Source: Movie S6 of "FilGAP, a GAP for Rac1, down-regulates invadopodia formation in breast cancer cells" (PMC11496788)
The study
The authors use cultured breast cancer cells to ask whether FilGAP, a GTPase-activating protein (GAP) that inactivates the small GTPase Rac1, has a role in invadopodia, the actin-rich protrusions with which tumour cells degrade extracellular matrix. They deplete FilGAP or express normal or mutant forms.

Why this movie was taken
It belongs to a set of time-lapse recordings comparing cells that express GFP alone, GFP-FilGAP wild type, GFP-FilGAP mutants or GFP-Rac1. Here a rat mammary adenocarcinoma cell (MTLn3) expresses GFP-FilGAP R175A, a mutant lacking GAP activity, together with mCherry-cortactin. The cell was seeded on gelatin, serum-starved, then stimulated with EGF (50 ng/ml in the described protocol) and imaged immediately at 37°C with a 100× objective. The single greyscale panel shows mCherry-cortactin; cortactin is a core component of invadopodia. The GFP channel is not shown. One image every 2 min for 1 hour, 31 frames; the printed clock runs from 00:00 to 01:00 (read as hours:minutes). Scale bar 10 µm.

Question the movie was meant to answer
How does the cortactin signal in this cell behave over the hour after EGF, in number, position and timing of any distinct spots?

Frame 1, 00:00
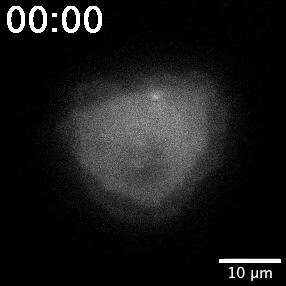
This breast tumour cell degrades matrix with invadopodia, actin-rich protrusions on its underside. Cortactin is part of their core: it binds Arp2/3 and actin filaments and stabilises branches. In other work on MTLn3 cells, EGF triggers cortactin-containing precursors within minutes, some of which persist and mature by recruiting proteases, while Rac1, acting through PAK and cortactin phosphorylation, promotes their disassembly. EGF also drives Rac-dependent lamellipodia, where cortactin also gathers. FilGAP normally switches Rac1 off by speeding GTP hydrolysis; R175A cannot, so this cell tests whether GAP activity matters for how many cortactin spots form and how long they last. Endogenous FilGAP is presumably still present, and Rac1 activity is not measured here.

At the start of imaging, most mCherry-cortactin is still a dispersed cytosolic pool, seen as a diffuse haze across a compact cell roughly 25 µm wide. The dimmer area toward one end is probably the nucleus, which largely excludes cortactin. No cortactin-rich rim marks an active lamellipodium. One compact spot, about 1 µm across, already stands out near the margin opposite that dim area. It is a candidate precursor, either left from before EGF or very newly formed; an endosomal actin patch or small ruffle could look alike. Its lifetime, and gelatin degradation not shown here, would help decide.

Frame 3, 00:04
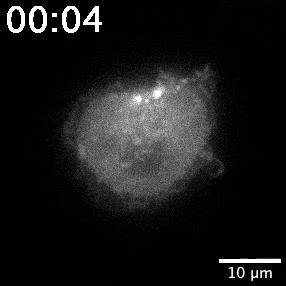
Within four minutes of imaging, the cell concentrates cortactin into a cluster of actin-rich spots at one margin, a timing that fits EGF-induced assembly of invadopodium precursors. The original site brightens by 00:02 and is larger and brighter by 00:04. By then a second strong spot has appeared about 3 µm along the same margin, with a small one between them and fainter dots leading toward a pointed corner of the cell. In other work, EGF receptor signalling through Src and Arg phosphorylates cortactin, promoting N-WASP- and Arp2/3-driven branching; here local recruitment from the cytosolic pool is the probable source.

The cell also extends a small protrusion on another side, whose edge carries weak cortactin, probably a ruffle. Because the spots lie so close to the margin, folded ruffles remain an alternative. Sharper focus than at 00:00 may exaggerate the gain, and faint spots could have been missed at the start.

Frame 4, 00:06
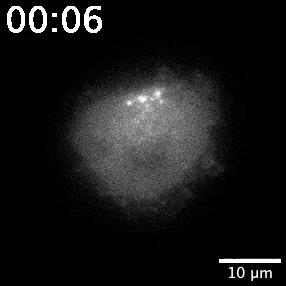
The cell is remodelling its cortactin cluster rather than simply adding to it, with some sites holding while others appear or shift within two minutes. The strong spot nearer the pointed corner, which occupies the same place as the single spot at 00:00, stays in position but is smaller and dimmer; it is therefore the oldest site. Its former partner is now centred roughly 0.7 µm closer to it, near where the small intermediate spot lay, so the two may have merged, or one assembled as the other faded. A distinct new spot extends the row the other way, to about 5 µm, and a small one sits just inside the oldest spot. Such turnover fits young precursors exchanging cortactin with the cytosol as branched actin assembles and disassembles, but two-minute sampling cannot separate movement from replacement.

Weak cortactin also trails inward from the cluster, perhaps small actin patches or vesicles. The dots toward the corner are barely detectable, while the side ruffle survives in a weaker form, so protrusive actin is still active there. The cell is softer in focus, so neither the weaker dots nor the dimming proves disassembly.

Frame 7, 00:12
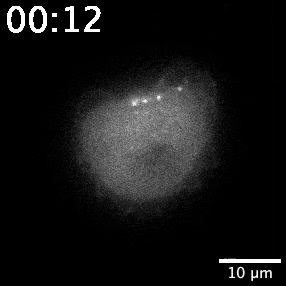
The cell keeps its main cortactin sites while losing less stable ones, as expected if only some precursors are stabilised. Three spots remain traceable for six minutes, and the one nearest the corner is the original 00:00 site, now 12 minutes old and displaced by only about 0.5 µm. They are strongest at about 00:08, then smaller and dimmer, and the end spot farthest from the pointed corner shifts slightly toward its neighbours. A fourth spot is distinct at 00:12, nearly 4 µm toward that corner. It builds at a site that has carried a weak dot since 00:02–00:04, so cortactin is probably being loaded onto an existing small site rather than a new one. Small patches inside the row change position between 00:08 and 00:10 and are gone or barely visible by 00:12, so they are probably short-lived precursors or actin on vesicles.

At 00:08–00:10 the cell also shows thin, weakly cortactin-edged sheets around the corner, probably EGF-driven lamellipodia or ruffles. Near the corner, what I called the margin is therefore the thick cell body's edge, which weakens the edge-ruffle alternative there. Softer focus at 00:12 may hide the sheets and small patches.

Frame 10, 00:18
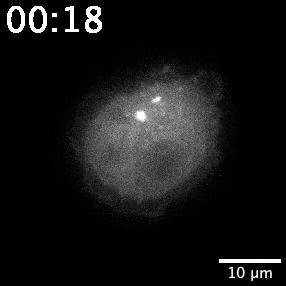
The cell is now concentrating cortactin at two sites while abandoning others. Between 00:12 and 00:14 it loses the end spot farthest from the corner and nearly all of its neighbour, so two of the three sites I took as stabilised were not. A new site, barely above the haze at 00:12 about 1.5 µm inward of the lost end spot, builds from 00:14 and is about 1.7 µm across by 00:18. Probably branched actin is expanding there, though fusion of patches or one large actin-coated vesicle would look similar.

The original site, present since 00:00 and so now 18 minutes old, becomes brighter and elongated. The spot toward the corner fades again as these two grow, so focus alone cannot explain the change, but a weak dot remains there in the same place.

The cell spreads thin, weakly cortactin-edged sheets around much of its periphery at 00:14–00:16, probably Rac-driven lamellipodia. By 00:18 the edge of the thick body lies about 1 µm farther out from the original site than at 00:12, while the spots stay nearly in place, further favouring ventral precursors over edge ruffles.

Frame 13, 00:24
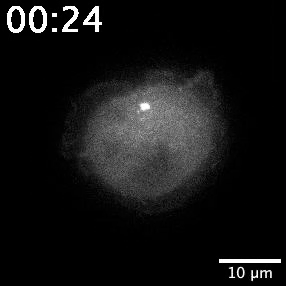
The cell is down to one dominant cortactin site, because the site that led at 00:18 is dismantled while the original site survives, enlarges and moves toward it. The inner spot breaks into an uneven, lobed patch at 00:20, is small and dim by 00:22, and is a faint trace at 00:24. It lasted about 10 minutes, consistent with a precursor that was never stabilised.

The original site, now 24 minutes old, is about 1.5 µm across and has travelled roughly 2.2 µm in six minutes, at about 0.35 µm/min. Most of this is along the body edge, away from the pointed corner; its distance from that edge changes little. The gap between the two spots closes from about 3.6 to 2.0 µm as one fades and the other brightens. They were still separate when the inner spot lost most of its signal, so cortactin may have returned to the cytosolic pool, but small pieces joining the original site are not excluded.

The weak dot near the corner stays put, so stage drift cannot explain the travel. My earlier argument from near-stationary spots is therefore weaker: this may be a mobile precursor carried by cortical actin flow, or an actin-coated endosome.

Thin, weakly cortactin-edged sheets, probably lamellipodia, remain around the periphery and are broad at 00:24.

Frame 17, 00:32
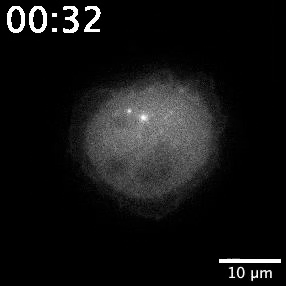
The cell gathers cortactin into one large patch and then sheds most of it, leaving a small site where the dismantled inner spot had been. At 00:26 the main site swells into a lobed patch almost 3 µm wide with a small satellite, and its centre moves about 1.1 µm inward, into the gap between the original site and the last trace of the inner one. The two may have joined, or new branching may have bridged them; an expanding patch that collapses within minutes also recalls the ventral actin rosettes EGF induces in other breast cancer cells [PMC4370635]. By 00:30–00:32 the patch is a spot about 1 µm across with at least two thirds of its signal gone, so disassembly probably outpaced recruitment.

The remaining spot lies within 0.5 µm of the inner spot's place at 00:22. It is probably the original site, but a revived inner site is possible, so its continuity through 00:26 is likely rather than certain. Its travel slows after 00:28, which suggests anchoring, though a slowing actin-coated endosome would fit too.

A bright spot about 3.5 µm outward is present only at 00:28, too brief for a stabilised precursor. Another, about 2.5 µm from the main site, is faint at 00:28–00:30 and distinct at 00:32, consistent with local recruitment. The weak dot near the corner persists, and thin peripheral sheets continue.

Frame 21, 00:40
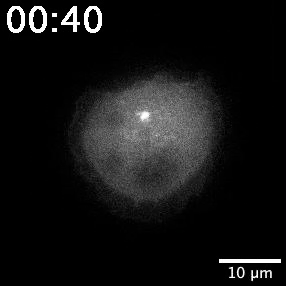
The cell rebuilds its main cortactin site and now holds it nearly in place, the behaviour expected of a stabilising invadopodium precursor. The site roughly doubles its signal by 00:34 and is about 1.5 µm across by 00:40, so the disassembly I inferred at 00:32 was only a temporary dip. It has moved only about 0.4 µm over these eight minutes, which weakens the mobile-endosome reading. If it is the original site, it is now 40 minutes old; maturation still cannot be judged without matrix degradation.

The younger neighbour shifts about 0.5 µm toward it by 00:34 and is gone by 00:36, through merging or disassembly. The main site had already brightened while the two were separate, so fresh recruitment from the cytosol probably contributes.

The small dot near the corner, about 7 µm away, brightens at 00:36–00:38 and is barely detectable at 00:40. This is the same place that has carried weak cortactin in nearly every frame since 00:02, so it is a second long-lived site, small and fluctuating, rather than a new one; a small adhesion or ruffle base is also possible. A diffuse patch appears toward the nucleus at 00:38 and has largely dispersed by 00:40, perhaps transient actin on vesicles. Faint peripheral sheets continue.

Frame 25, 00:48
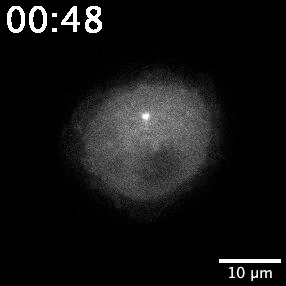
The cell maintains its main cortactin site almost exactly in place, so an anchored, stabilised precursor looks increasingly likely. It moves only about 0.2 µm net over these eight minutes while the cell's thin edges reshape. If continuous with the original spot, it is now 48 minutes old. The site loses its small lateral extension and contracts in width and total signal by roughly a fifth, yet stays bright. Branched actin is probably being trimmed while cortactin keeps exchanging with the cytosol, although focus could affect the apparent size. A long-lived actin-coated vesicle remains possible.

No new strong site is initiated. The small corner site about 7 µm away brightens at 00:42, is joined by a fainter dot beyond it at 00:44, and is barely detectable at 00:46–00:48. Its return to the same place suggests repeated loading of cortactin at one fixed spot, perhaps a small precursor, an adhesion or a ruffle base.

Thin sheets shift around the periphery, broad beyond that dot at 00:42 and pointed at the nuclear end at 00:44, suggesting continuing lamellipodial activity.

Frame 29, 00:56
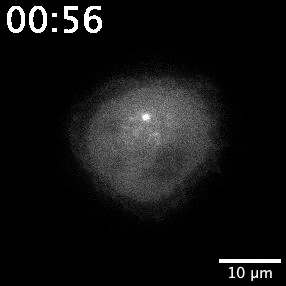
The cell keeps its main cortactin site anchored, which strengthens the case for a stabilised invadopodium precursor; if it is the original site, it is now 56 minutes old. It stays within about 0.3 µm while the cell's edges keep reshaping, so it probably holds to the ventral cortex or matrix. It broadens and contracts slightly between frames but remains bright, suggesting that cortactin recruitment roughly balances loss. Whether it has matured to degrade gelatin still cannot be judged.

The cell also gathers weak cortactin between this site and the nucleus: faint patches become visible by 00:54 and are more distinct by 00:56, about 3 µm from it and close to where the patch at 00:38 lay. Their dim, scattered form and juxtanuclear position suggest actin on endosomes or Golgi-derived vesicles more than new precursors, though a focus change could also reveal them.

The small corner site about 7 µm away is weak at 00:50–00:52, clearer at 00:54 beside a pointed sheet, and not detectable at 00:56, so its cortactin load continues to fluctuate. Peripheral protrusions keep changing place, consistent with continuing lamellipodial activity.

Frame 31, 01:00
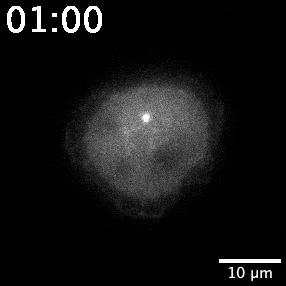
The cell ends the hour with one dominant cortactin site. The site stays within about 0.2 µm and remains bright and compact, about 1.3 µm across, while the thin sheets reshape and carry a faint cortactin edge at 01:00. This supports an anchored, probably stabilised precursor in which cortactin gain and loss roughly balance. If continuous with the spot at 00:00, it has lasted the full hour; it has certainly stayed in place since about 00:30.

The patch nearest the nucleus has dispersed by 00:58. Another, nearly 4 µm from the main site, persists faintly to 01:00, probably as vesicle-associated actin. The small corner site, about 7 µm away, is visible again at 00:58 and weak at 01:00. It has recurred in almost the same place since 00:02, so that spot repeatedly assembles or retains a little branched actin.

Over the hour, early initiation gave several bright sites, most lost within about 10 minutes, and one survivor that moved before settling. Long persistence is therefore possible with R175A present, but endogenous FilGAP may contribute; this single cell cannot show the mutant's effect, and matrix degradation remains untested here.

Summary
Invadopodium precursors assemble when EGF signalling drives branched actin growth; cortactin binds and stabilises the branches. In other work, Rac1 acting through PAK1 and cortactin phosphorylation promotes their disassembly [PMC5388532], and FilGAP's GAP activity inactivates Rac1. R175A lacks that activity.

This cell starts with a mostly cytosolic cortactin pool and one weak spot at 00:00. It gathers cortactin into several sites by 00:04 and holds a row of four along the edge of the thick cell body at 00:12, then dismantles most of them. A larger inner site builds from 00:14 and is nearly gone by 00:24. The original 00:00 site survives: from 00:18 to 00:24 it slides along the body edge toward the inner site, at 00:26 it swells over the gap between them, and by 00:30 it is a small spot close to the inner site's former place. It rebuilds by 00:34 and stays almost fixed until 01:00. A weak dot near the pointed corner also recurs in one place from 00:02 onward. Thin peripheral sheets, probably lamellipodia, reshape throughout. The survivor is probably a stabilised precursor, though a long-lived actin-coated vesicle is not excluded.

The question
The movie answers this clearly for the dominant sites, and partly for faint ones. Cortactin goes from one weak spot (00:00) to four distinct spots in a row (00:12), then two bright spots (00:18) and one dominant spot (00:24, 00:48, 01:00). Most other bright sites last about 10 minutes or less, with new ones at 00:28–00:34. The survivor is traceable for the whole hour if it stayed the same structure through 00:26, where joining with the inner site is possible. It moves about 0.5 µm up to 00:12, nearly 4 µm net between 00:12 and 01:00, but only about 0.2 µm after 00:48. The weak corner dot is present in nearly every frame from 00:02 and shifts by less than 1 µm. Focus changes, clipped bright pixels and two-minute sampling limit counts and identities.

One long-lived spot is not specific to this mutant: the GFP-only cell in the same set also keeps a dominant spot from the start to about 00:56, and the GFP-Rac1 cell has several spots that persist for long periods. With one cell per movie, no Rac1 activity and no matrix degradation, the movie cannot show what R175A causes.

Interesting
1. The surviving site moves at up to about 0.4–0.6 µm/min between 00:18 and 00:26, first along the body edge and then inward, before anchoring; the corner dot stays put, so the motion is not stage drift. Cortical actin flow may carry a precursor until it grips the matrix, or it may be a vesicle that stops. The motion is fairly certain, the cause is not. TIRF with Tks5, an endosome marker and fluorescent gelatin would separate these.

2. The survivor swells at 00:26, loses at least two thirds of that signal by 00:30 and rebuilds by 00:34, near the place where the inner site was dismantled. Two sites may have joined, or one patch of ventral cortex may support repeated assembly. Confidence is moderate, because bright spots are clipped and focus contributes. Faster confocal stacks with Tks5, a Rac1 biosensor and FRAP could test this.

3. Several early sites give way to one as the survivor grows. Sites may compete for limited Arp2/3 or cortactin, or the EGF response may simply decline. This is speculative from one cell. Ablating the survivor, or repeating EGF stimulation, and counting new sites across many cells, including wild-type FilGAP and GFP controls, would help distinguish these.

